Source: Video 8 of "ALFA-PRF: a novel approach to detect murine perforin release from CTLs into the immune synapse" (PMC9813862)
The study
Perforin is the pore-forming protein that cytotoxic T cells use against target cells. Mouse perforin is hard to image live, so the authors fused a short ALFA tag to its amino-terminus and add fluorescent anti-ALFA nanobodies to the medium during imaging.

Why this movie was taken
Other experiments used antibody-coated glass; this one uses real target cells. CD8 T cells from Prf1-/- OT1 mice (no perforin of their own) carry mCherry-tubulin (grey, microtubules) and ALFA-PRF-TMH, a tagged, disulphide-locked perforin that cannot lyse cells. Targets are mouse EL4 lymphoma cells, loaded with SIINFEKL peptide that OT1 cells recognise, expressing Lifeact-GFP (cyan, actin) and stuck to the glass. Magenta is the anti-ALFA Alexa 647 nanobody, which binds the tag. Live spinning disk confocal z-stacks, shown as one merged 3D view; 17 frames, clock (h:mm:ss) from 0:00:00 to 0:12:36, about 47 s apart on average. Scale bar 2 µm.

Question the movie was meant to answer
Can tagged perforin be detected when a T cell meets a target cell, and if so, where and when?

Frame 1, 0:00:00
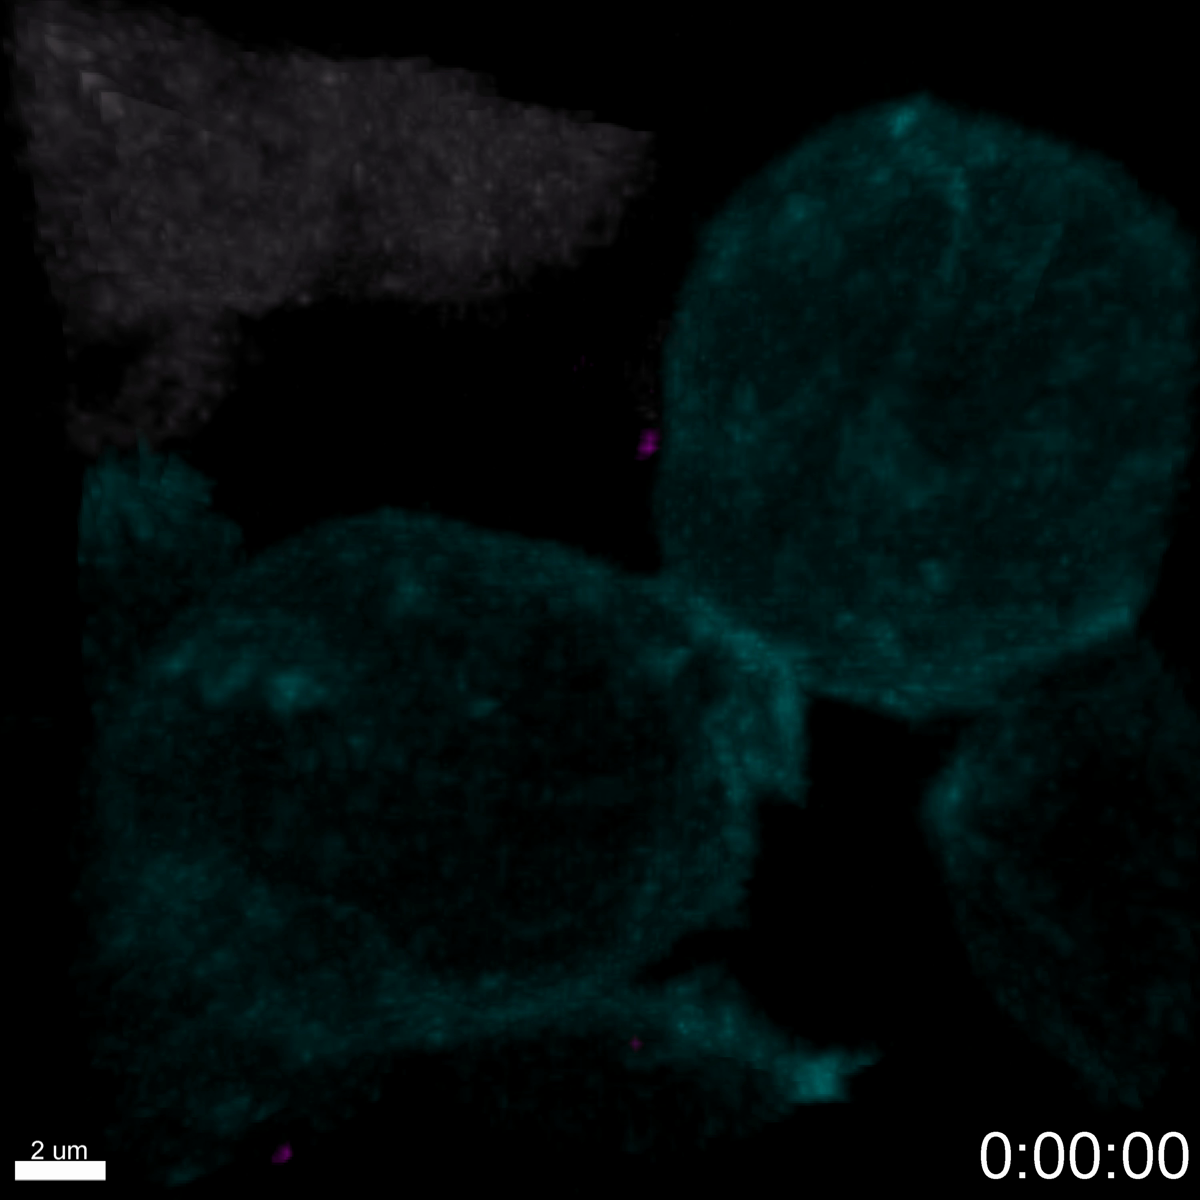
A cytotoxic T cell kills by recognising peptide-MHC through its T-cell receptor, forming a synapse, turning its centrosome and microtubules toward the target, and releasing granules of perforin and granzymes into the cleft. Perforin normally inserts into the target membrane and forms pores that let granzymes in. Here the disulphide lock blocks lysis, so the SIINFEKL-loaded EL4 cells should survive the perforin itself, while secretion can still be followed. The nanobody sits in the medium and should not reach tags inside intact granules, so new signal at a contact would report perforin exposed by exocytosis.

At the start, the T cell does not yet have a broad contact with the large EL4 cells. Its tubulin-labelled body lies across a gap from them, although a short process reaches down to, or nearly to, Lifeact-positive material of a target beside it. The part of the T cell that is visible has dim, diffuse tubulin and no clear centrosome, but the imaged volume cuts through the cell, so its centrosome may simply lie outside and polarity cannot be read. The EL4 cells have actin-rich cortices and bright protrusions where they adhere to neighbours or glass.

A few nanobody spots already exist away from the T cell body, one beside the rounded target near faint tubulin specks. These could be perforin-bearing remnants of an earlier encounter or nanobody aggregates; they are the baseline against which to judge secretion.

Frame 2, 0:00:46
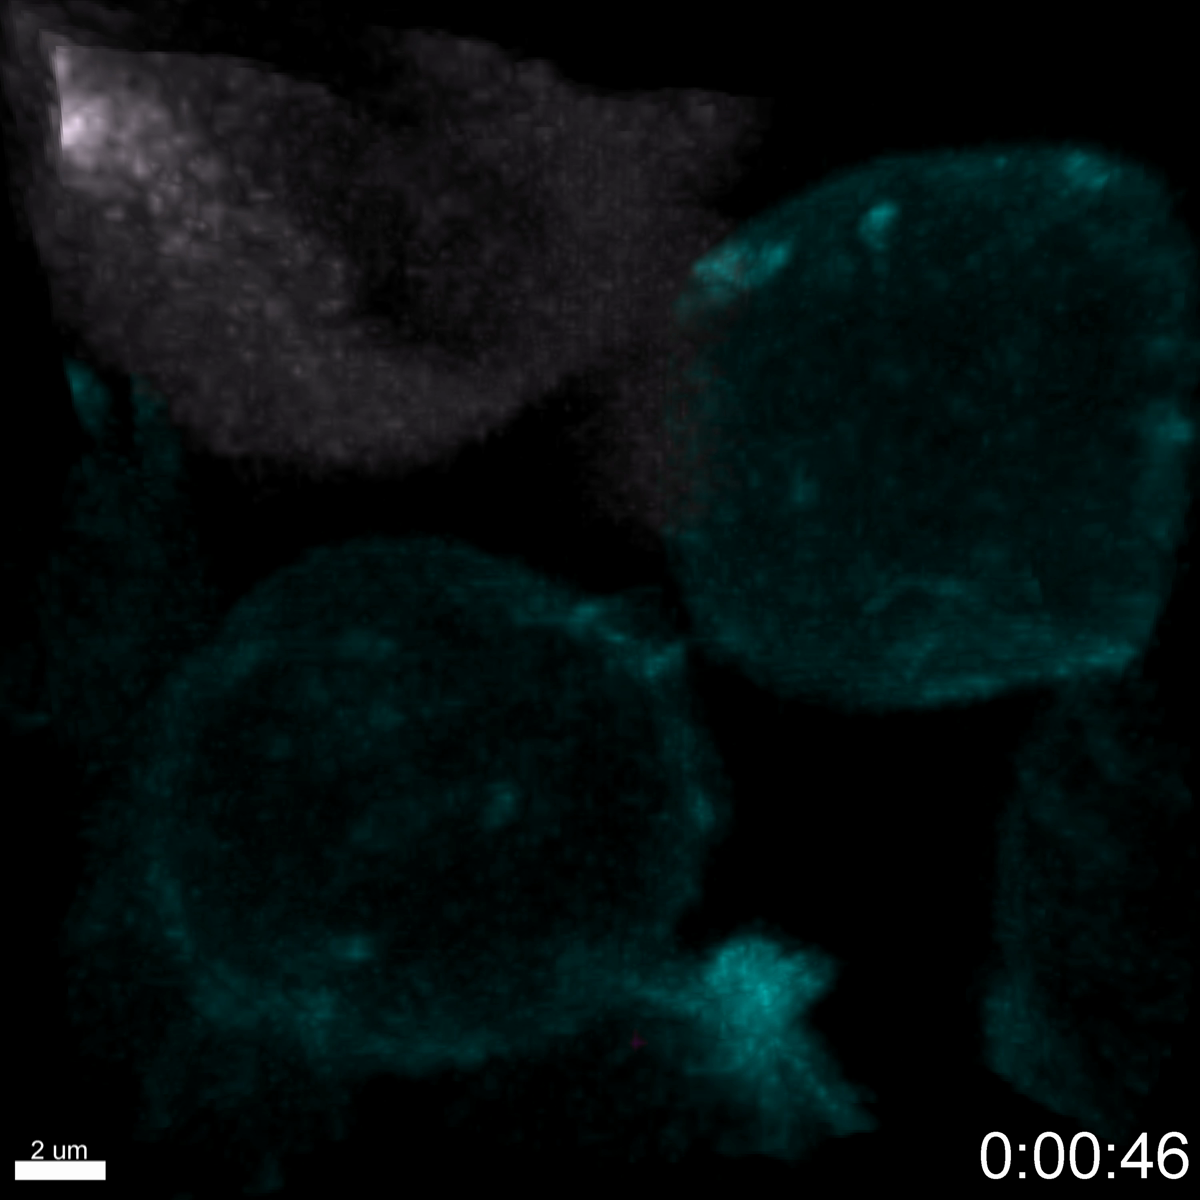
The T cell has met the rounded EL4 cell: within 46 s it crossed the gap and now lays a thin, tubulin-poor front along the target's near side, slightly overlapping it in this merged view. Such a front is probably driven by actin, which is unlabelled in the T cell, with microtubules lagging behind.

The T cell's microtubule array can now be read. Tubulin is brightest at the end farthest from this target, probably around the centrosome, and extends forward around a dark oval that is probably the nucleus. This rear-centrosome layout is typical of a crawling T cell, so the centrosome has not yet turned toward the contact.

No nanobody signal appears at the interface, so there is no sign of perforin exposure yet. The earlier spot beside this target is gone, so it was not a stable baseline; a tiny speck near the lower target stays put. That target's Lifeact-rich protrusion has spread into a broader ruffle away from the T cell, probably its own motility.

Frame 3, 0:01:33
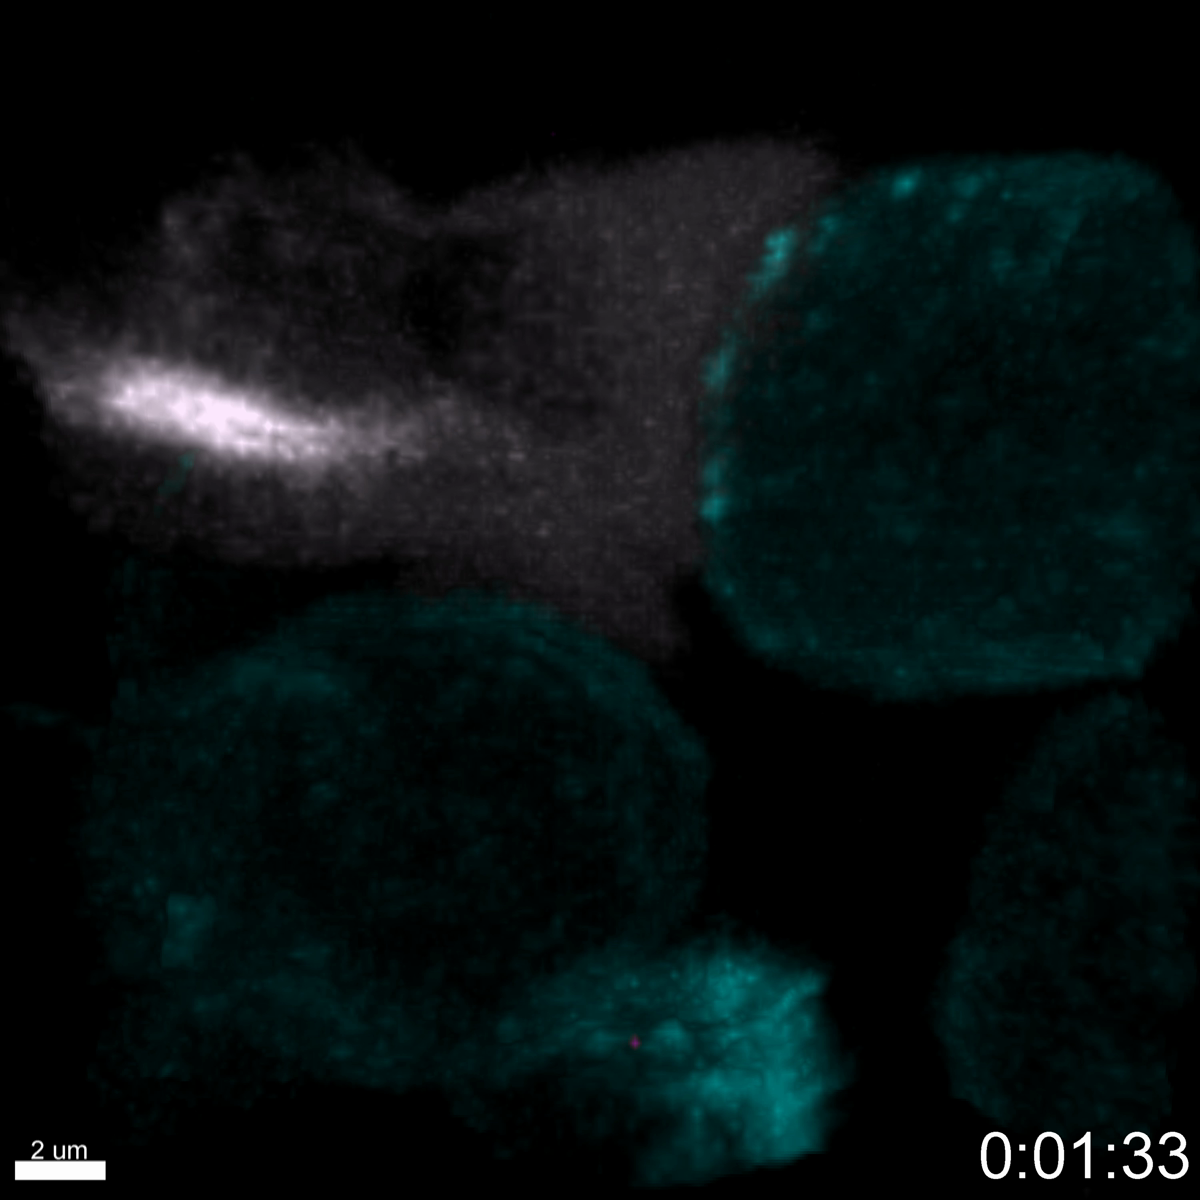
The T cell is turning first touch into a broad synapse, and its microtubules are starting to reorganise. Its thin front now lies along roughly 8 µm of the rounded EL4 cell's near side, and another lobe reaches the top of the lower target. The tubulin-rich region has left the far corner and become a bright, elongated band beside the dark nuclear area, its tapered end pointing toward the synapse. This probably reflects microtubules gathered around a centrosome being drawn forward, perhaps by dynein at the contact, although whole-cell movement could contribute. The band's front end is still several micrometres short of the target, so the centrosome has not docked.

Lifeact spots now line the target's contacted edge, suggesting that T cell pushing or adhesion is rearranging its cortex. No nanobody signal appears there, so perforin exposure is still undetected. The tiny speck stays fixed while the lower target's ruffle spreads around it, so it is probably stuck to the glass.

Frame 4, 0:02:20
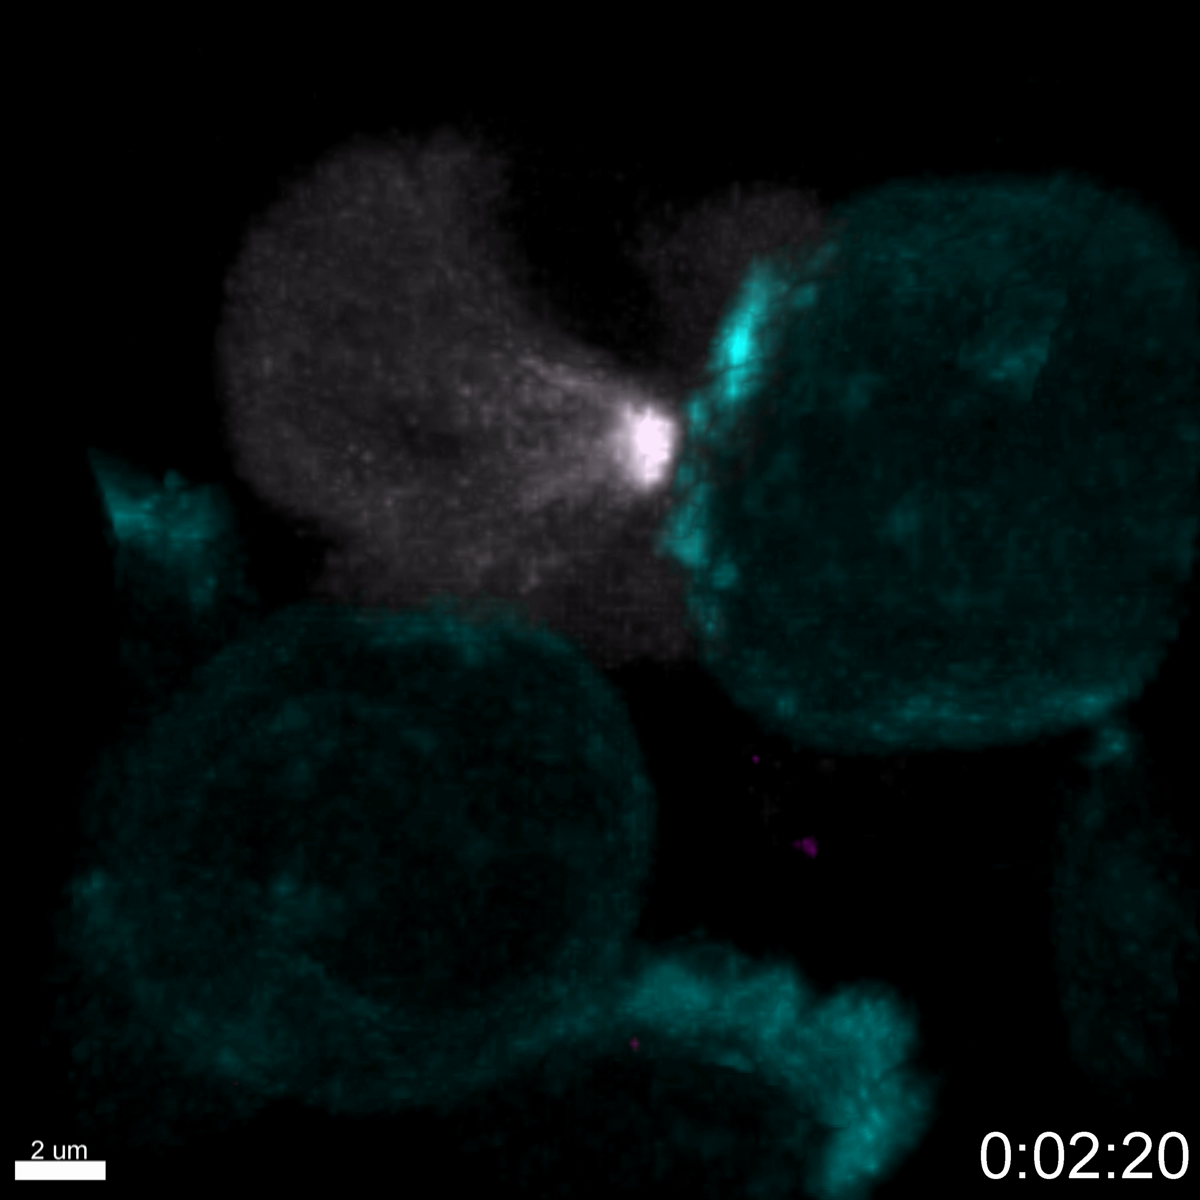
The T cell has docked its centrosome at the synapse, the step that positions the microtubule tracks for granule delivery. The elongated tubulin band has condensed into a compact focus, probably the centrosome with its dense microtubules, less than 1 µm from the rounded EL4 cell's edge in this merged view. Microtubules fan rearward from it, with the cell body now trailing behind. The brightest tubulin moved roughly 10 µm in 47 s, while the T cell's rear, which had reached the edge of the field, advanced by at least 5 µm. Body movement therefore probably combined with internal pulling, plausibly by cortical dynein. Docking comes no more than 2.3 minutes after first contact, quicker than the average of about 6 minutes reported for OT-I T cells on peptide-loaded EL4 cells (PMC4448150). The T cell still touches the lower target, but its centrosome has gone to the rounded one.

The target's Lifeact spots have merged into a bright cortical streak beside the docking site, suggesting that T cell force or adhesion is locally remodelling its actin.

No nanobody signal marks the synapse, so docking precedes detectable perforin exposure. New specks lie several micrometres away between the targets, more likely drifting material than local secretion.

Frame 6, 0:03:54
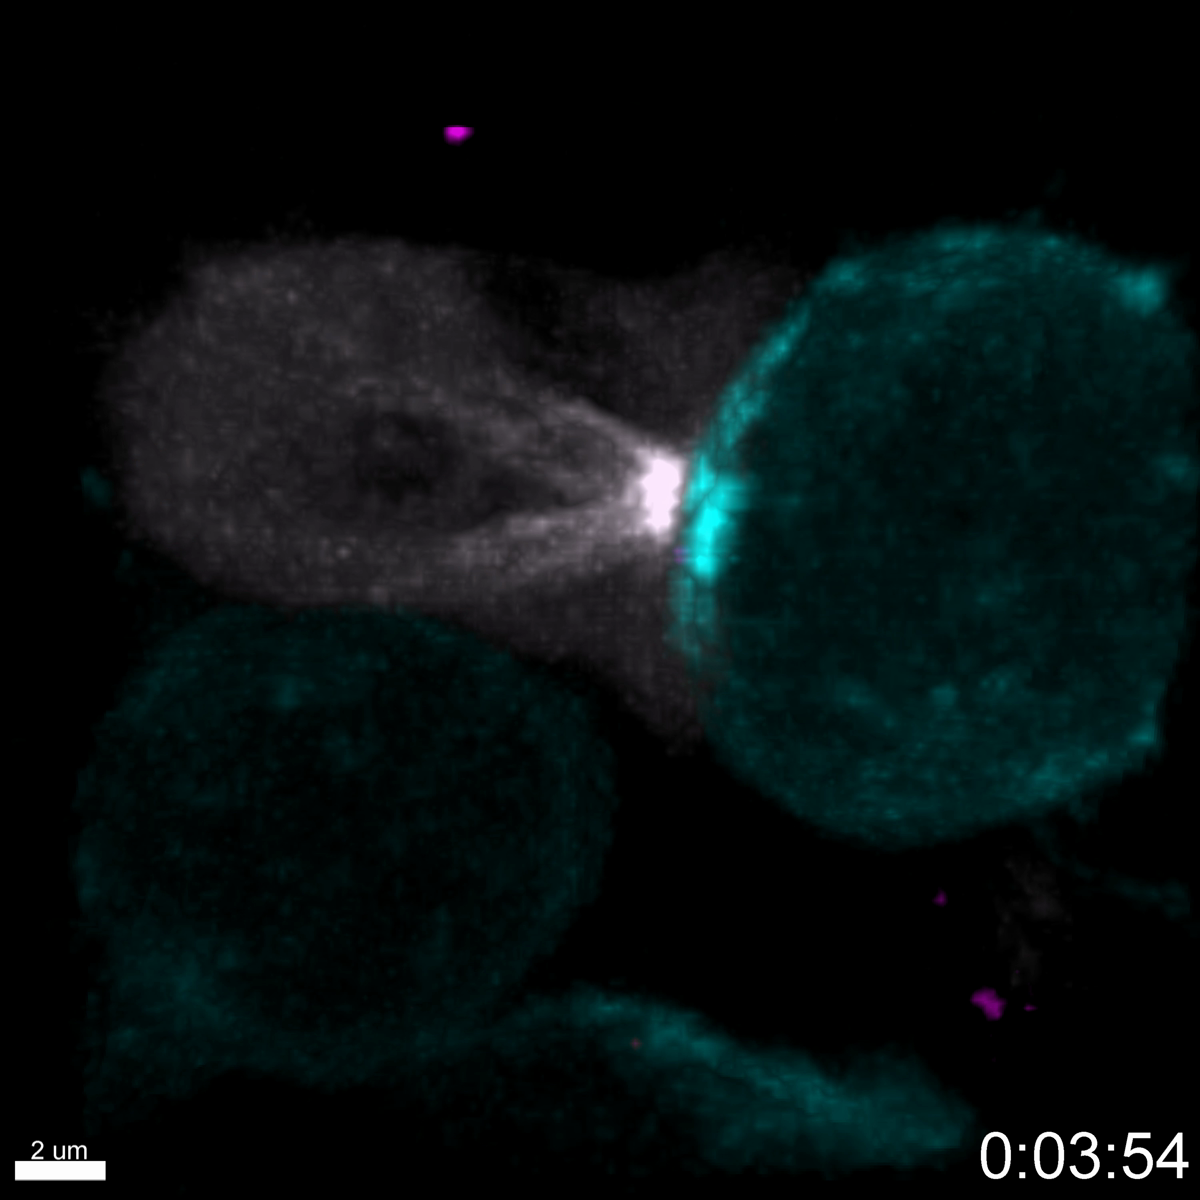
The T cell keeps its centrosome docked, holding the synapse in a secretion-ready state. The tubulin focus stays tight against the rounded EL4 cell even as the T cell's rear extends about 2.5 µm away. Microtubules now form clearer bundles along both sides of the dark, probably nuclear, region, converging on the focus. These are the tracks along which granules could be carried by dynein, though granules are not visible here.

A very faint nanobody speck now appears at the interface just beside the centrosome, absent 47 s earlier. Its position fits a first perforin exposure, about 1.5 minutes after docking was first seen, but it is too weak to call until it brightens or persists. The stronger spots beyond the T cell and between the targets are away from the synapse and are more likely drifting material.

The target's earlier Lifeact streak broke up, and a new bright patch formed almost opposite the centrosome. Its cortex is therefore still being remodelled, probably by T cell force or adhesion; the lysis-dead perforin makes pore damage unlikely.

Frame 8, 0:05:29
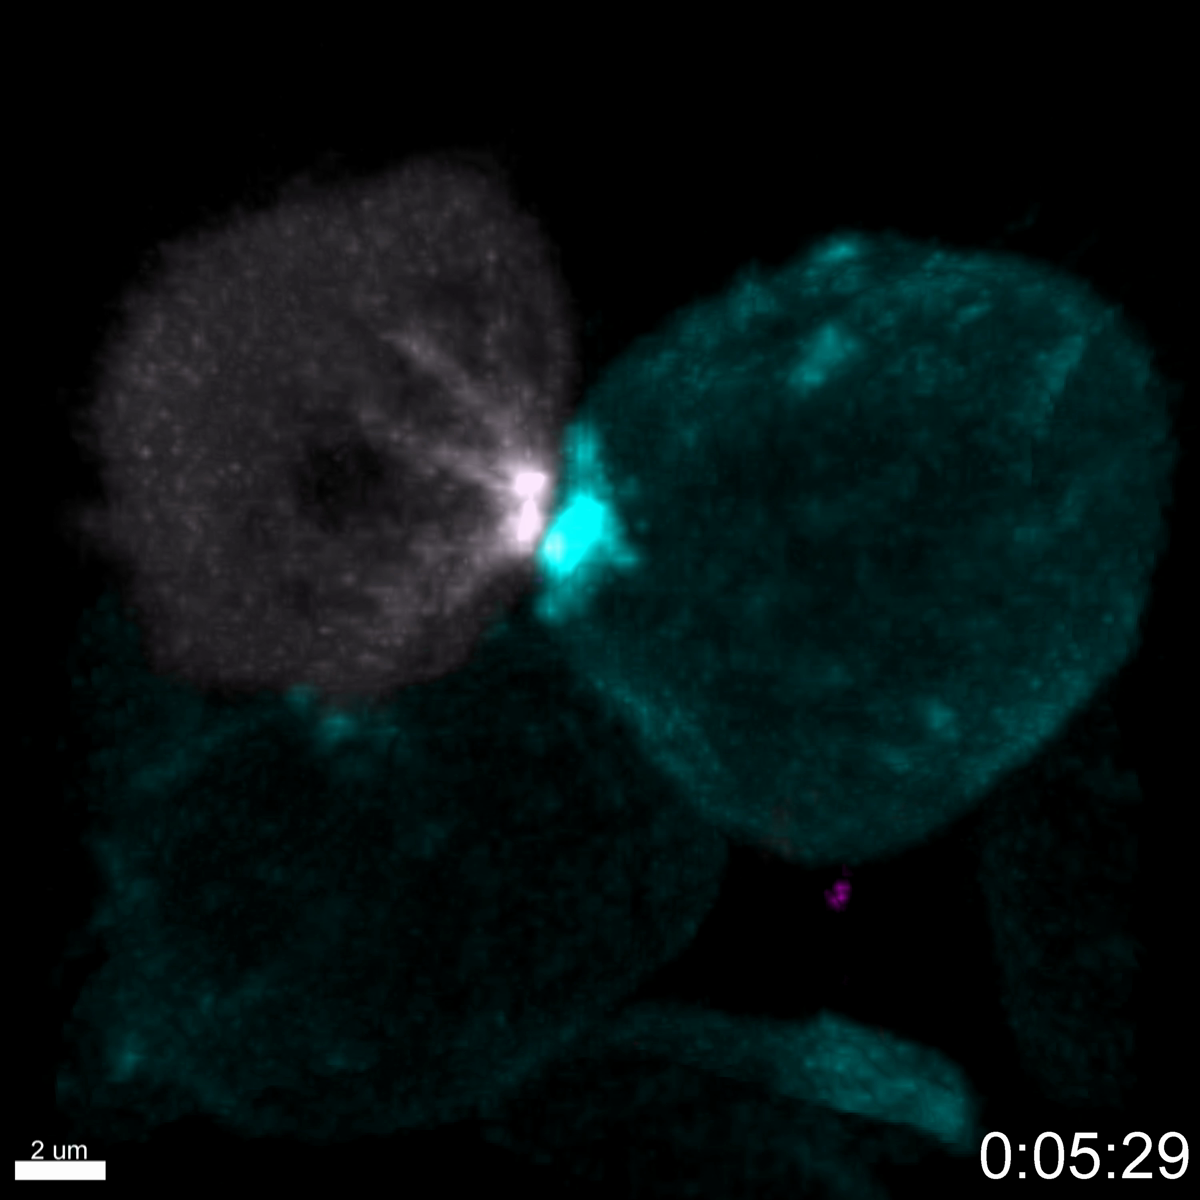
The T cell has turned its spread contact into a compact, tightly coupled synapse. Its thin lobes withdraw and its body shortens and rounds up, while the contact narrows from roughly 10 to 4–5 µm. Its rear barely moves, yet the contacted face of the EL4 cell shifts about 3 µm toward it and tapers, and the rest of the target follows by roughly 2 µm. The T cell is therefore probably hauling the whole target inward through adhesion and actomyosin contraction while drawing out its near face, though target motility could contribute.

The centrosome stays docked throughout, and its tubulin focus now appears as two adjacent spots, possibly two centrioles or just bundled microtubules. Opposite it, the target's Lifeact patch persists and thickens inward, consistent with cortical actin building up under force.

A compact pale spot about 0.5 µm wide sits at the patch's T cell-facing edge at 0:04:42 and again at 0:05:29, 1.2–1.5 µm from the centre of the tubulin focus and close to where the faint nanobody speck was. It is a discrete dot separated from the focus by a dimmer gap, so nanobody overlapping Lifeact is the likelier reading. A little early perforin has therefore probably been exposed about 2.4–3.2 minutes after docking was first seen, although a tubulin fragment would look much the same. The remaining distinct nanobody spots lie outside the synapse.

